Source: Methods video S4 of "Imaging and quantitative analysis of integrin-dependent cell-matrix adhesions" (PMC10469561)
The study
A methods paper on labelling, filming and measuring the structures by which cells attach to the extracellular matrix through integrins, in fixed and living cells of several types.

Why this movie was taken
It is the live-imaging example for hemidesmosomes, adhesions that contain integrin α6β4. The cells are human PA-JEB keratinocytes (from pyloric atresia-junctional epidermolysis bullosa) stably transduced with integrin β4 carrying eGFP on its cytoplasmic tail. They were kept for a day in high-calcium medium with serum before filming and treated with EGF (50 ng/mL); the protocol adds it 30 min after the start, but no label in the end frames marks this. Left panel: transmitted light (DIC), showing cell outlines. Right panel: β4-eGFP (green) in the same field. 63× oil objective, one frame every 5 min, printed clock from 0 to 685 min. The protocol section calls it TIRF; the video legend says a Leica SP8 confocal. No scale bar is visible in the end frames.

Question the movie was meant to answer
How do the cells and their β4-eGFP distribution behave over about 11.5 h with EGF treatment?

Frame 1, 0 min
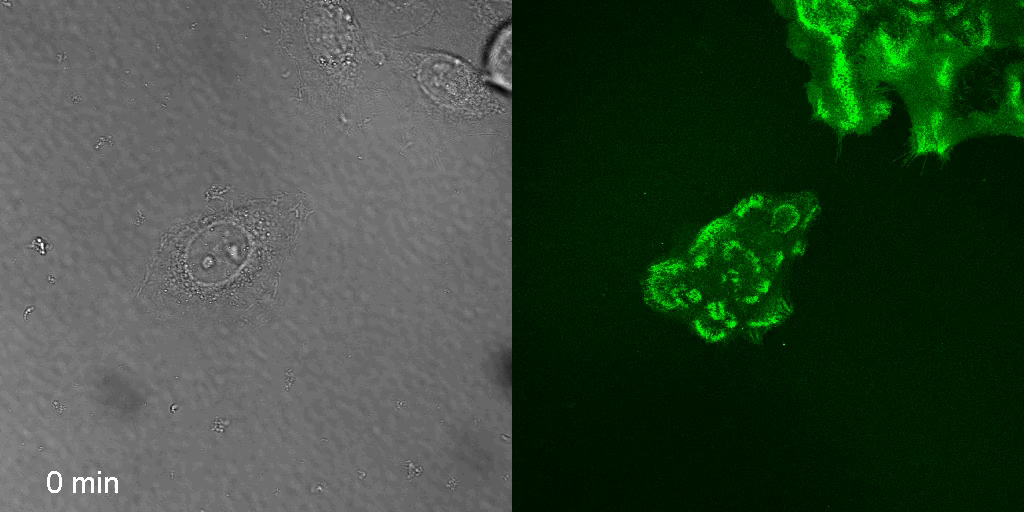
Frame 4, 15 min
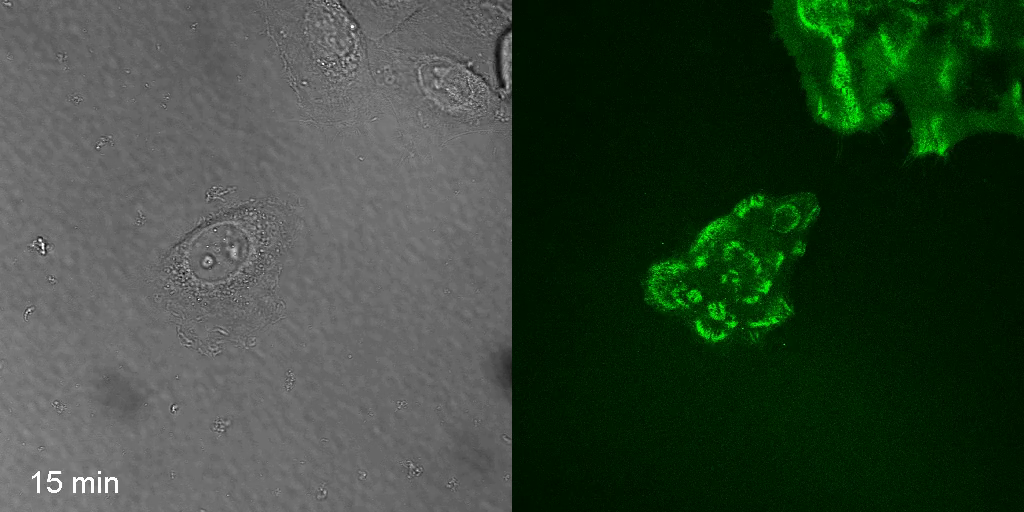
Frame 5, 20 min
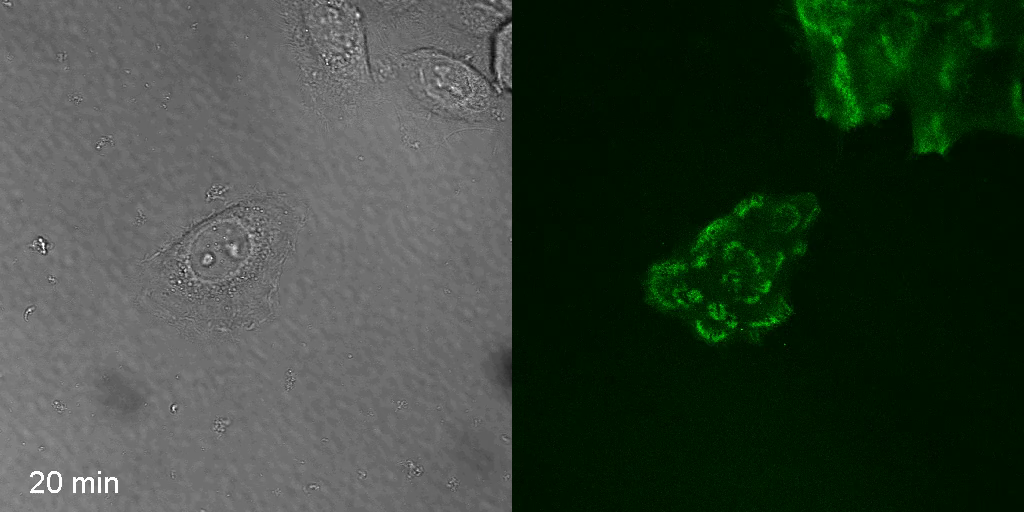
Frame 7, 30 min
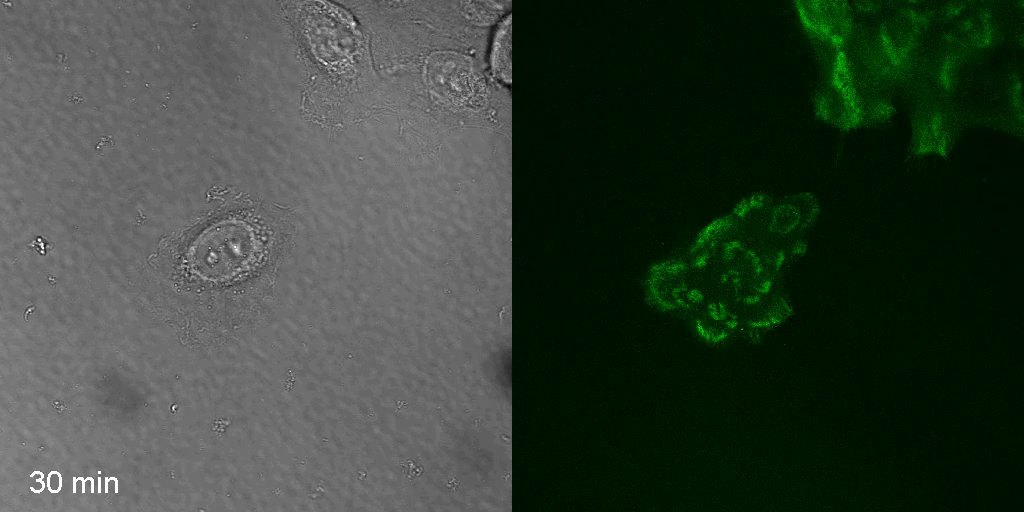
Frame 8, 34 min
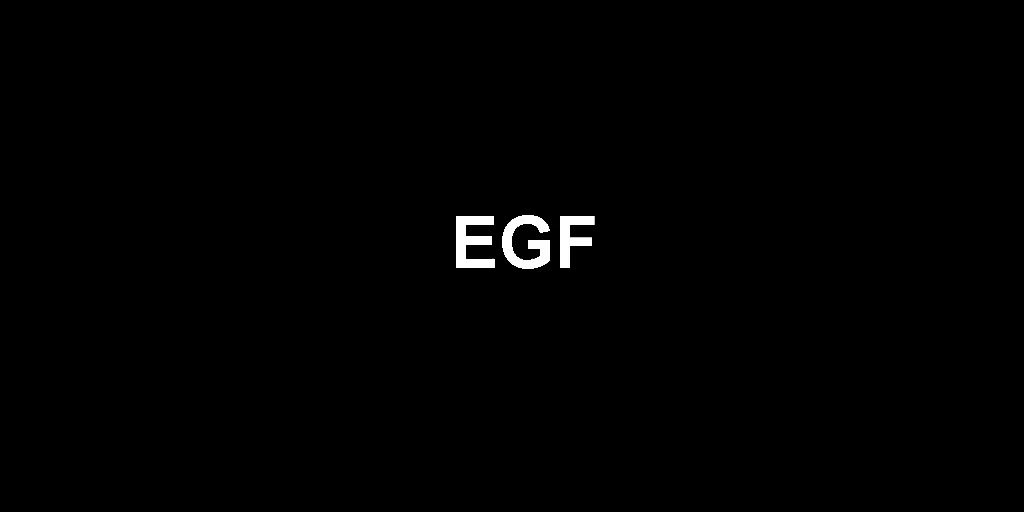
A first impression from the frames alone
A second keratinocyte reproduces the first cell's β4 ring and arcs at the same sites. Seen: a hollow β4 ring near the lone cell's tip at 0 min breaks into streaks over about 145-240 min as that cell retracts. A ring of similar size reappears at the same place under the incoming cell by about 265-285 min and lasts to 685 min. The adjoining arcs, flank band and lower patch also fall on former cluster positions, while the lamella outside them stays diffuse. Fixed specks in the transmitted-light panel do not move, so registration drift is not the cause. Established: keratinocytes deposit laminin-332, the α6β4 ligand. Inference: the first cell left a matrix template that dictates the next cell's hemidesmosome pattern, even within a cell. Because the ring's streaks fade only shortly before the new ring appears, β4-bearing membrane left behind could also be the template.

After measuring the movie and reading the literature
A newcomer cell reuses another cell's adhesion pattern
In one filmed case, a skin cell rounded up to divide and a neighbour crawled onto its spot and rebuilt the same ring and arcs of attachment sites in the same places, which the source paper's own figure legend already describes in outline.

The decisive tests of cause cannot be run on this file: laminin is unlabelled and both cells carry the same tag. What can be tested is the pattern, in one takeover of one cell's site by another.

That pattern is real. The lone keratinocyte starts with a small closed β4 ring, a broken inner circle and marginal arcs. As it rounds, these fray into radiating fibres, and it later appears as two bodies, which the authors identify as division. A colony cell spreads over the vacated area. Of its later clusters, 13 of 13 (frames 70-78) and 18 of 19 (132-140) sit on the first cell's clusters. The local-contrast maps correlate at 0.75-0.80 well inside the edge with the ring masked, best at exactly zero shift, against at most 0.23 for shifted maps. Debris moves less than 1 px. The copy is not complete: 4 of 20 early clusters are unfilled at frames 70-78 and 2 of 20 at the end.

The ring returns at the same centre within 1 px. Its rim excess falls from 37 to 10-13 grey levels but does not vanish; it rises to 31-35 as the lamella crosses at frames 53-54, dips while the lamella is very bright, and reaches 58 at the end. Two further sites in the movie also refill in register, one each: a colony bar-and-hook, whose refilling cell I did not track, and the left lobes, regained by a body left by the first cell.

What carries the pattern? The late map follows the original map better than the streaks seen just before arrival, for every frame number and gap tried and in 20 of 21 blocks. This favours a fixed layer over visible leftovers. Against it, the residue resembles the original (r up to 0.78), is noisier, and keeps a faint ring, so leftover membrane may contribute. Laminin-332 is the natural candidate, since keratinocytes deposit it with small rings and it is the α6β4 ligand (established), but here it is inferred. Hence 'partly supported'.

It is not new. Figure 7 shows this sequence and says that laminin-332 patches vacated by the mitotic cell are seized by the migrating one. Small closed β4 rings also appear in fixed cells of this line, and footprint re-occupation after mitosis is known. What remains is a measurement of fidelity and speed in one event. One nuance: the left lobes are regained by about frame 100 (r 0.82), so the legend's 'hindered' spreading is partial.

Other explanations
1. Left-behind β4-bearing membrane as main template (about 0.12, raised from 0.07). For: weak ring residue never vanishes; hook dots persist for hours. Against: partial correlations. A contribution alongside matrix remains open.
2. First cell's own β4 simply seen beside cell 2 (<0.02). Rim excess rises from 10-13 to 41-58 grey levels after arrival, while the first cell's body lies elsewhere.
3. Shared outline only (<0.01). Interior r 0.75-0.80 with the ring masked.
4. Drift, ghosting or splicing (<0.01). A check.
5. Fixed glass feature or serum protein patch (about 0.03). DIC shows no ring correlate (r -0.06 to 0.03), but a thin protein layer would be invisible in DIC.

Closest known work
Nearest: PMC10469561, the source (opened): same event, same cause proposed. Left as new: only the measured fidelity and timing, in 1 takeover.
PMC7614879 (opened, passages): daughters re-occupy the mother's footprint guided by retraction fibres and persistent adhesions. Differs: daughters, outline only.
PMC3341393 (opened, passages): keratinocytes deposit rosette-like laminin-332 with small rings, which supports strong adhesion. Differs: no live pattern transfer in passages read.
PMC7438003 (opened, passages): β4, plectin and laminin-332 co-stained in fixed PA-JEB/β4 cells. Differs: no takeover in passages read; figure not viewed.
PMC12798988 (opened, passages): live tagged laminin β3 and HD maturation in corneal cells. Differs: no cell replacement in passages read.
Older GFP-β4 live studies are memory leads not found by search, untested.

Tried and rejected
Drift, duplicates, saturation, background change. Margin-only match. Residue as sole template: disfavoured, not eliminated. My own statement that the ring was gone by frames 50-51: withdrawn after the fixed-site test found a weak remaining rim. DIC correlate of the ring: none. Right-hand hook patch as a residue-free site: not clean, a neighbour's tip and streaks lay there.

